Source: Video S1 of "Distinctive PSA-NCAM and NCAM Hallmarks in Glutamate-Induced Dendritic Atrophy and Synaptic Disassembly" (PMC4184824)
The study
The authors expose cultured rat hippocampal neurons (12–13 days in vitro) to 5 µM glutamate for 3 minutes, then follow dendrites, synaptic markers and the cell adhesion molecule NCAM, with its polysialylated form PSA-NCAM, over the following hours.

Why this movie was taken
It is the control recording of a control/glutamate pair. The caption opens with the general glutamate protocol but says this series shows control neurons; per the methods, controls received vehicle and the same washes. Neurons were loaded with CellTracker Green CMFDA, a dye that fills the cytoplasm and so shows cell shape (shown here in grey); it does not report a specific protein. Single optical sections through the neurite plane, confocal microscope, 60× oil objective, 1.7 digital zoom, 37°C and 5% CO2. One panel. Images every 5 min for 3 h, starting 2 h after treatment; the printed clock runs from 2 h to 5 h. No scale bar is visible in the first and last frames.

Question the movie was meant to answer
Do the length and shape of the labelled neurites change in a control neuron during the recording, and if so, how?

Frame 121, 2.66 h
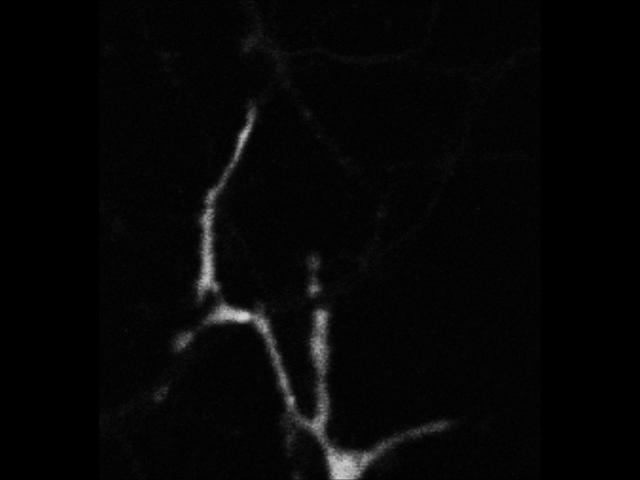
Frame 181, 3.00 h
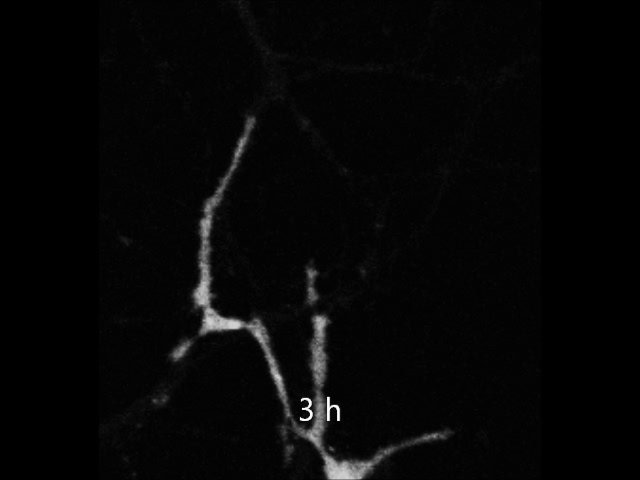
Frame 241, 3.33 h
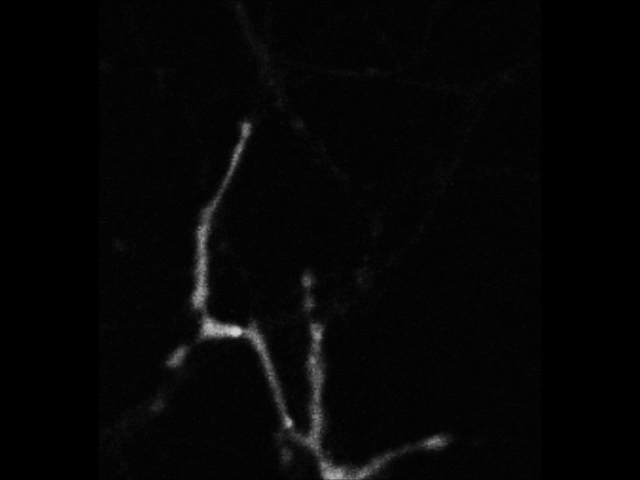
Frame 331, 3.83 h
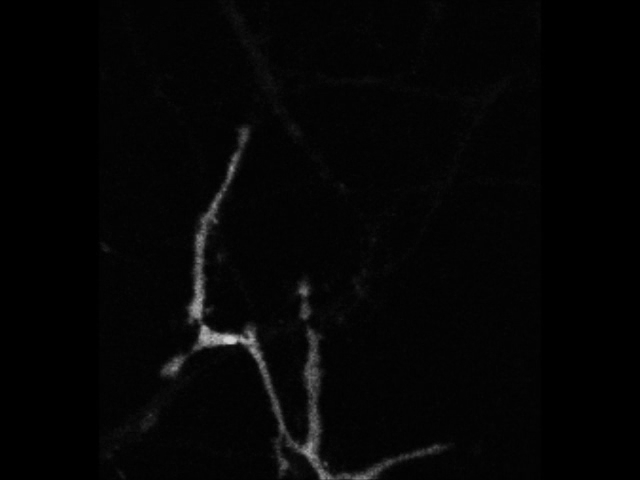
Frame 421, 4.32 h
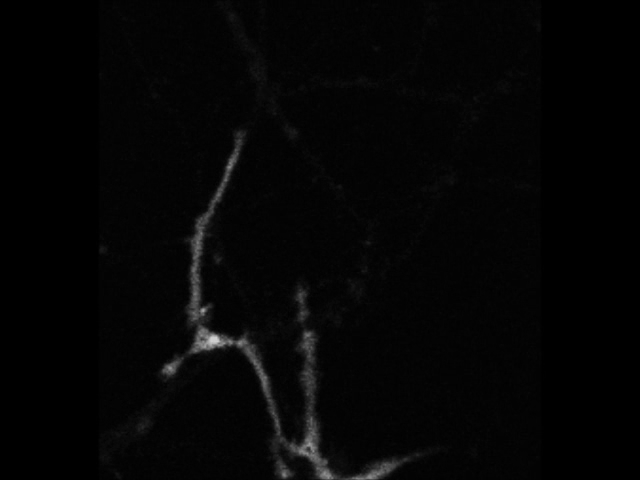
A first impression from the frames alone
A dye-rich packet reverses direction, crosses a branch point slowly and stops at the mouth of one daughter process. Seen: the packet is near the apex at 2.67-3.33 h, nearer the branch point at 3.5-3.67 h, back toward the apex at 3.83 h, then moves steadily to the neck of the long process by 4.83 h and stays there at 5 h, while the arch around it holds its place. Established: opposing microtubule motors reverse cargo, and dendrites can have mixed microtubule polarity. Inference: this is far slower on average than typical motor runs, so it may be a large organelle (autolysosome or mitochondrial cluster) in a tug-of-war, held up where tracks diverge. A local thickening that migrates, or two packets brightening in turn, could look similar at ten-minute sampling.

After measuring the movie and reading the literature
Slow dye-bright body shuttles along a nerve branch
In one untreated cultured neuron, a dye-bright body about 2 micrometres across shuttles back and forth along a short stretch of neurite, then creeps through a branch junction to the base of one side branch, while the neurite around it barely moves; what the body is, and what moves it, is unknown.

What cannot be tested comes first: nothing here shows what the body is, what moves it, or whether the branch point holds it up. The movement itself, in one control neuron, is real.

A CMFDA-filled hippocampal neuron carries a small bright body on the bridge between the bend of a neurite and a branch junction. The file holds only 19 different images, ten minutes apart. After alignment on the neurite outline, the body is found in 15 of 15 images from 2.67 h. It moves toward the junction and back to the bend by 3.33 h, to the junction side at 3.50-3.67 h, back at 3.83 h, and then leftward at every image, through the junction to its upper corner at 4.83-5.00 h. Steps reach 11 pixels, about 2.5 um by my estimate from the figure's scale bar. Nearby edges slip 3-6 pixels over the whole period, so part of the net travel may be deformation, but the reversals remain. Vacated places go dark.

Several points went against the first account. The body reverses more than once and was probably there from 2 h. The junction remodels between 2.67 and 2.83 h. The final stop is two images. The core is clipped at the display maximum throughout while the neurite fades about twofold, so its growing prominence says little about dye content.

Among the other movies, 1 of 3 shows something similar. In a glutamate-treated CMFDA neuron a spot goes from a daughter into a junction, stays from 2.50 to 4.33 h, and leaves down the trunk; it is the strongest compact spot there in 18 of 18 images, though its identity across large jumps is inferred. Two larger bodies in that neuron stay put. The GFP control is a weak negative.

A bulky organelle or cluster in stop-and-go movement is the best reading. A migrating swelling remains a serious rival: the bridge is wider where the body sits (p=0.004 at one position, weak at another), yet a thin neurite merely scaled up in brightness looks equally wide. Ten-minute sampling cannot distinguish slow creep from fast runs with pauses, so the motor tug-of-war is unsupported rather than refuted, and actin-patch stalling is as well documented.

The paper uses these images for neurite length alone; Fig 3B shows the spot without comment. Reversing, pausing cargo and branch-point residence are known. What is left is an unidentified CMFDA-bright body in two cells, an ordinary case of modest interest.

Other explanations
1. Migrating local swelling of cytoplasm (about 25%). For: at x=256 the outline is wider with the packet than without (11.3-14.6 versus 8.9-10.8 px, p=0.004; half-height 9.7-11.4 versus 7.9-10.6, p=0.014; 4 versus 8 images, which are not independent), a check. At x=250 the difference is weak (p=0.083 and 0.15, 3 versus 6). Against: scaling the packet-free profile up to the packet's brightness gives as wide an outline (11.4-17.4 px; no excess, p=0.86), so brightness alone suffices, and clipping inflates half-height; the body also stays small within the broad junction at 4.33-4.83 h.
2. Two bodies brightening alternately (about 7% for 2.83-3.83 h; about 1% for 4.0-5.0 h). For: clipping and 10 min gaps. Against: vacated sites darken; later intermediate positions.
3. Drift, focus or clipping artefact (about 2%). The reversals remain against nearby landmarks; clipping distorts size and brightness.
4. Bouton or debris on the neurite (about 5%). For: a bright round floating body enters the field at 4.67 h. Against: the packet stays inside the neurite outline.

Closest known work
PMC6669925 (opened; nearest): lysosomes in cultured hippocampal dendrites stop and go and stall at actin patches by passive hindrance and myosin Va tethering; it cites bidirectional dendritic lysosomes (Goo 2017) and argues against tug-of-war as the pausing mechanism. Same: cell type, stop-and-go cargo, long stalls. Differs: labelled, seconds scale, synaptic actin patches rather than branch points.
PMC4749546 (opened): retinal dendritic mitochondria often reverse, move at about 0.13 um/s and are enriched over 15-fold at branch points at maturity.
PMC10035078 (opened): RAB7 late endosomes move about 50:50 both ways in dendrites, dynein-dependent.
PMC8209480 (opened): Golgi outposts stable at dendritic branch points.
PMC5372798 (abstract only): soma-to-tip actin waves, a poor fit to a reversing body.
Left as new: only that an unidentified CMFDA-bright body of about 2 um does this over hours. Searches 19, 24 and 25 found no such report.

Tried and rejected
A check registration failed and a check gave no output; rerun in a check. The bright-area centroid wandered at 2.83-3.00 and 3.50-3.67 h because the junction is near saturation; replaced by a blob filter. True brightness and dye content not measurable (clipped). Swelling test run: wider outline with packet, but explained equally by brightness, so undecided. Jitter check on stationary S2 bodies: median step 1.1-1.8 px, maximum 2.0-3.3 px.

